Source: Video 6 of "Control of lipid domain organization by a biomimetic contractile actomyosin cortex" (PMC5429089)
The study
The authors build a cell-free "minimal actin cortex". Biotinylated actin filaments (rabbit skeletal muscle actin) are anchored through neutravidin to biotinylated lipids in an artificial membrane that separates into liquid-ordered (Lo) and liquid-disordered (Ld) domains. They test how actin binding and myosin activity relate to the arrangement of the lipid domains.

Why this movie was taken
It is a close-up of a small area of a mica-supported bilayer (DOPC:PSM:cholesterol 3:3:1) with myosin filaments and ATP added. No cells are present. Left: membrane dye DiD, which labels the Ld phase, so Lo domains appear dark. Middle: actin filaments labelled with Alexa-488-phalloidin, which are anchored to the Lo phase. Right: merge, DiD red and actin green. TIRF microscopy; the original sequence has 337 frames 5 s apart, 28 min in total. This file has only 86 frames, so probably about 20 s per frame (inferred). No clock is printed. Scale bar 2.5 µm.

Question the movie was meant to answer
When myosin acts on the actin layer, what, if anything, happens to the position, shape and number of the Lo domains, and how does this relate to the actin signal?

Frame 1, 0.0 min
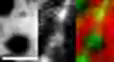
This is a membrane and actin layer rebuilt without cells. Saturated sphingomyelin and cholesterol pack into Lo domains within an unsaturated, DOPC-rich Ld phase that takes up DiD. Line tension at the phase boundary favours round domains and fewer, larger ones. Biotin-neutravidin links tie actin filaments to the Lo lipids, so a force on actin can be passed to the domains, resisted by membrane viscosity and drag from the mica support. Myosin filaments, unlabelled here, use ATP to slide and bundle actin; in related minimal cortices they break filaments and gather them into clusters. The experiment asks whether that reorganisation also moves, deforms, merges or splits Lo domains.

At the start, the Lo phase forms separate domains: one about 1.7 µm across with a slightly pointed side, part of another at the upper corner, and a small, faint one between them, probably near the resolution limit. Actin is already uneven. A band links a dense clump over the small domain to weaker signal on the large domain and a second clump below, where DiD is also low. Actin covers the large domain only partly, leaving its lower rim sparse. Myosin may have begun gathering filaments, but one frame cannot separate this from uneven initial binding.

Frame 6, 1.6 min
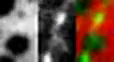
Actin is reorganising faster than the Lo domains. The upper clump becomes compact by about 1 min and shifts roughly 0.3 µm toward the large domain, while the strand beyond it fades. Over the large domain, the actin patch thins between 1.0 and 1.3 min into faint diverging arms, as the lower clump brightens and lengthens upward. This fits myosin sliding and gathering filaments into bundles, though unlabelled myosin and loss of filaments from the TIRF field leave the mechanism uncertain.

The large Lo domain stays in place and ends slightly rounder; its point weakens and returns in between, so line tension may be competing with fluctuating pulls. The small domain persists without following the clump, which now lies mostly over Ld beside it. Their coupling is therefore loose, perhaps because few anchors engage or bundled filaments bridge across Ld. The low-DiD area below, partly hidden by the scale bar earlier, is a separate Lo domain beneath part of the lower clump. No merger or split has occurred.

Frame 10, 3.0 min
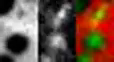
Actin is gathering over the large Lo domain, reversing its earlier thinning there. A compact patch brightens over the domain's upper half by 2.0 min, then spreads toward its centre by 3.0 min. The faint link to the upper clump weakens as the patch appears, while the lower clump reaches up toward the domain and then fades. Myosin is probably drawing filaments in along these links, with Lo anchors holding what arrives. Direct transfer isn't shown, and filaments returning to the TIRF field could contribute.

The upper clump stretches from about 1.0 into a 1.4 µm oblique bundle, briefly looking beaded at 2.6 min. Its far end extends away from the large domain while its near end stays where its earlier approach had brought it, so the bundle is lengthening rather than retreating. Filaments sliding apart or a bundle under tension could both do this.

The large domain stays put and nearly round despite its added actin. The pulls may be balanced, or too weak against line tension and drag. The small domain looks elongated at 3.0 min, but one frame near the resolution limit cannot establish deformation. The domains neither merge nor split.

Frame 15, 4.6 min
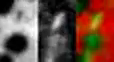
The upper actin bundle pulls in its far tail and starts to advance toward the large Lo domain, while the actin patch on that domain disperses. The tail persists to 3.6 min, then disappears by 4.0 min, drawing the far end in by about 0.5 µm as the near end advances about 0.2 µm. The bundle is therefore travelling as well as shortening. Myosin probably slides overlapping filaments inward and along their neighbours, although severing or lifting of the tail out of the TIRF field would also shorten it. The rod looks two-lobed at 4.3 min and continuous again at 4.6 min, so it hasn't clearly split.

The patch on the large domain dims by 3.3 min and becomes broader and patchier. A thin strand briefly joins it to the bundle at 3.6 min, then breaks or fades. By 4.6 min the lower clump extends a strand up to the domain. The gathering I described at 3.0 min was therefore transient, and the Lo anchors did not hold that actin in place.

The Lo domains remain separate and nearly stationary. The large one varies only slightly in outline. The small one is darker than at the start and compact at 4.0 min, then looks slightly longer toward the large domain at 4.3-4.6 min, on the side the bundle now covers. That is too slight to call deformation yet.

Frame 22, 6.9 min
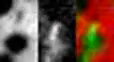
Actin in the upper bundle moves onto the large Lo domain, and the small Lo domain it leaves stretches along the same path. A faint strand joins the bundle to the domain's actin by 5.3 min, and the bundle tightens into a bright clump at 5.9-6.3 min. It drifts toward the domain, then makes its largest step, about 0.3-0.4 µm, between 6.6 and 6.9 min. There it lengthens again, with its near end overlapping the domain's upper rim. Both ends have advanced since 4.6 min, so this is net transport rather than stretching alone. Myosin probably hauls the bundle along connecting filaments, with Lo anchors offering a foothold at the rim.

The small domain keeps its far end in place while its near end reaches roughly 0.4 µm toward the large domain, as low DiD builds up where the bundle lay from 5.6 min and remains after the bundle has moved on. It is therefore drawn out rather than carried along. Some Lo lipids may be dragged by anchored actin that slips or detaches, although slow spontaneous spreading of such a small domain is possible. Brighter actin over this strip at the start caused no such dimming, so the darkening is unlikely to be shading by actin.

The large domain stays in place, within its usual fluctuation of outline. A gap of Ld phase still separates the two, and no domains merge or split.

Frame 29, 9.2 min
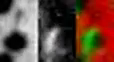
The stretched small Lo domain connects with the large one as the actin bundle moves further onto the large domain. At 7.6-7.9 min the bundle straddles the phase boundary. A second bright lobe then appears over the domain by 8.6 min, and the lobes join into a rod lying across it by 9.2 min. The rod's trailing end has advanced about 0.4 µm, while actin on the domain's far side thins. Myosin is probably sliding the bundle inward and gathering domain-bound filaments into it.

The last gap of Ld phase closes quickly: a faint low-DiD tail first spans it between 8.2 and 8.6 min, just behind the bundle's trailing end, and remains through 9.2 min. In the same 20 s the large domain's rim steps out by about 0.1 µm toward the tail, so both domains contribute to the contact. Line tension favours such a join once two boundaries touch. The bundle had already passed along this path, so anchored actin may have drawn the Lo strip out, although spontaneous boundary fluctuations remain possible.

The bridge is much fainter than the large domain or unresolved in width. It probably marks the start of fusion, but a continuous Lo connection can't be proved here.

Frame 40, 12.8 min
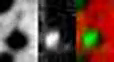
The actin rod contracts into a compact clump on the large Lo domain. It shortens from about 1.9 to 1.2 µm, fastest before 10.2 min and more slowly after, then thickens and brightens most clearly from 11.5 to 12.8 min. Both ends draw in, the far end most, so the clump gathers on the half of the domain nearer the bridge. Fainter actin around it and the strand toward the lower domain also wane. Myosin is probably sliding filaments past one another and gathering the remainder, now over a membrane rich in Lo anchors; filaments moving closer to the TIRF surface could add brightness.

The large domain is drawn out toward the bridge. Its rim there grows a cone standing about 0.2 µm beyond the adjoining boundary by 11.2 min and keeping that height through 12.8 min, while the low-DiD tail persists. A cone running into a steady tail makes a thin Lo bridge more likely than a passing fluctuation. The clump's trailing end has withdrawn about 0.3 µm inside the rim, so visible actin is not pushing or pulling the cone outward; a connected strip of Lo phase would draw it out by itself. The small domain is fainter by 12.8 min, which could mean Lo material is draining across, but its contrast has fluctuated. Fusion is still not established.

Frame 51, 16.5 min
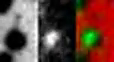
Actin contraction has stalled while the small Lo domain begins to shrink toward the large one. The clump stays over the same part of the large domain at the length it had reached by 12.8 min, its edges roughening and sprouting brief projections without further net shortening. Myosin has probably used up most of the slidable overlap between filaments, or is working against Lo anchors and a jammed filament core; falling ATP could look the same.

The low-DiD tail holds its full length until about 14 min. From about 14.5 min its far end, where the small domain lay, fades and draws back by roughly 0.3 µm, leaving a small dark spot at the tip at 16.5 min. The part next to the large domain keeps its contrast. Loss from the far end with the bridge intact fits Lo lipids draining along it under line tension, although dissolution into the Ld phase could also begin at the smallest part. No distinct actin bundle lies along the tail, so continued actin pulling is a weaker explanation; drag or pinning on the mica may keep the drainage slow.

The large domain's rim stays sharply pointed toward the tail through 14.5 min, then blunts by 15-16 min without losing its connection. The larger domains keep their positions relative to one another.

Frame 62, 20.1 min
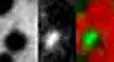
The large Lo domain now appears to absorb what remained of the small one. The dark spot at the tail's tip is gone by 17.1 min. The tail keeps shortening toward the large domain, leaving a stub on a pointed rim at 18.4-18.8 min and only a faint one by 20.1 min. Since about 14.5 min its far end has drawn back roughly 0.7 µm, or about 0.1 µm per minute, far slower than the 20 s in which the bridge closed. Loss from the far end inward fits Lo lipids draining through the bridge as line tension shortens the boundary, so fusion is now the likeliest outcome. Dissolution into the Ld phase is still possible: the large domain has become slightly larger, but its neighbours' edges have moved outward too, so the gain can't be assigned to the lost domain.

The actin clump stays on the large domain, changing from irregular to a more even oblique rod without clear shortening. Myosin-driven actin probably helped form the bridge earlier, while line tension completes the merger. The rim's blunting by 16.5 min did not last, since it sharpens again around the stub.

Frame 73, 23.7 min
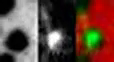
The large Lo domain finishes taking in the bridge, and line tension then largely rounds it. A faint stub and sharp point show again at 20.8 min, and a slight point remains at 21.4 min. By 22.4 min the rim is smooth, with no separate small domain or tail. This supports fusion, though dissolution of the last Lo lipids into the Ld phase remains possible because the slight growth of the large domain is no greater than the outward shift of its neighbours' edges.

Actin on the domain changes from an oblique rod to a slightly broader, brighter clump by 23.1-23.7 min, with little shortening. Myosin may still be packing filaments there, or some may have settled closer to the TIRF surface. From about 22.1 to 23.7 min a faint strand links the clump toward the upper-corner domain, and at 23.7 min the large domain's outline turns slightly angular. Renewed pulling is possible, but the strand brings neither actin nor a domain closer. The remaining Lo domains stay separate.

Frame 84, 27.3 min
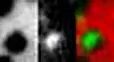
The system has nearly settled: a compact actin clump sits on one rounded Lo domain, and neither moves relative to the other beyond a small shared drift. The small Lo domain and its bridge don't return, which strengthens the case that this loss was lasting, most likely through fusion, though dissolution can't be excluded.

The clump alternates between oblique and blockier shapes without sustained shortening, so myosin is probably no longer producing net contraction, whether because of jamming, anchoring to the Lo lipids or falling ATP. Its slight dimming by 27.3 min could be bleaching. The faint strand toward the upper-corner domain fades and returns, but brings neither actin nor a domain closer, so the renewed pulling I raised at 23.7 min produced no lasting effect.

The large domain's rim briefly points at 24.4 and 26.0 min, then relaxes, consistent with line tension restoring roundness against small fluctuations or weak pulls. The remaining Lo domains stay separate.

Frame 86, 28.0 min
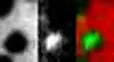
The system stays settled to the end of the movie. The actin clump keeps its place on the large Lo domain at the same length, and its width and brightness vary only within the range seen since about 24 min, apart from a brief projection at one end. Nothing here suggests renewed contraction, and the changes are too small to tell bleaching from filaments repacking or shifting in height within the TIRF field.

The large domain stays put, its outline slightly angular within its usual fluctuation. The small Lo domain has not returned, and the upper-corner and lower domains remain separate despite the faint actin strand toward the upper one.

Overall, this area ends with one fewer Lo domain. Actin crossed from the small domain to the large one before and while the small domain stretched along that path and joined it, so myosin-driven pulling probably helped start the merger and line tension finished it. That link rests on timing and place in a single event, and neither spontaneous coarsening nor dissolution is excluded.

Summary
Phase separation holds Lo domains apart in an Ld membrane, biotin-neutravidin links tie actin to Lo lipids, and unlabelled myosin uses ATP to slide filaments. Line tension rounds the domains and favours fewer of them, while membrane viscosity and the mica support resist movement.

For about 4 min, actin gathered and dispersed while the Lo domains barely changed. From about 3.6 min the upper bundle, first seen over the small domain, travelled across the Ld phase; it reached the large domain's rim by 6.9 min and lay across it by 9.2 min. As it left, the small domain stretched roughly 0.4 µm along the same path (about 4.6-7 min), and between 8.2 and 8.6 min a faint low-DiD bridge closed the gap. The large domain's rim then grew a cone toward it. Actin contracted from about 1.9 to 1.2 µm by 12.8 min and stalled. From about 14.5 min the small domain's far end drew back, and the tail shortened into the large domain by about 22 min. The system then stayed settled, with one fewer Lo domain.

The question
The movie answers this partly. During myosin activity the small domain was drawn out along the path of departing actin, joined the large one at about 8.6 min, and disappeared between about 14.5 and 22 min, so the number fell by one, most likely by fusion. The large domain shifted little, at most 0.1-0.2 µm toward the bridge, and grew a cone about 0.2 µm high (clearest at 11-14.5 min). Actin moved along this path before and during the stretching, which suggests that actin pulling started the merger and line tension finished it. Cause isn't established: this is one event without a no-myosin control, myosin is unlabelled, the bridge is barely resolved, and dissolution or spontaneous coarsening remains possible. In another recording with the same membrane composition and contracting actin, Lo domains also become fewer and thin Lo tails form beside actin clusters, so the event isn't unique to this spot.

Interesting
1. Actin left the small Lo domain without carrying it along, yet the domain stretched after it while its far end stayed put (about 4.6-7 min). Few engaged anchors, or anchors that slip or exchange lipids, could drag some Lo lipids but not the whole domain. Confidence is moderate. Vary biotin-lipid density and track single labelled anchors during contraction.

2. The bridge closed within about 20 s but took about 13 min to drain, keeping its full length until about 14 min and then retracting at roughly 0.1 µm per minute after strong contraction had ended. Pinning or drag on mica may slow line-tension retraction, or remaining weak actin may hold the bridge open. On mica, Lo and Ld domains without actin also fail to coalesce fully, which has been attributed to the support (PMC3957580). Confidence is high on the timing and low on the cause. Compare mica with cushioned or free-standing membranes, and sever actin with gelsolin or stop myosin with blebbistatin, using red-shifted or photostable forms because blue light inactivates blebbistatin.

3. The lower Lo domain lost most of its actin signal by 12.8 min yet persisted, while the large domain, apart from its cone, stayed nearly round under its dense clump. Visible actin may be unnecessary for maintaining domains at this composition. Confidence is moderate, since sparse filaments could remain undetected. Depolymerise actin and measure domain size across temperatures near the mixing transition.

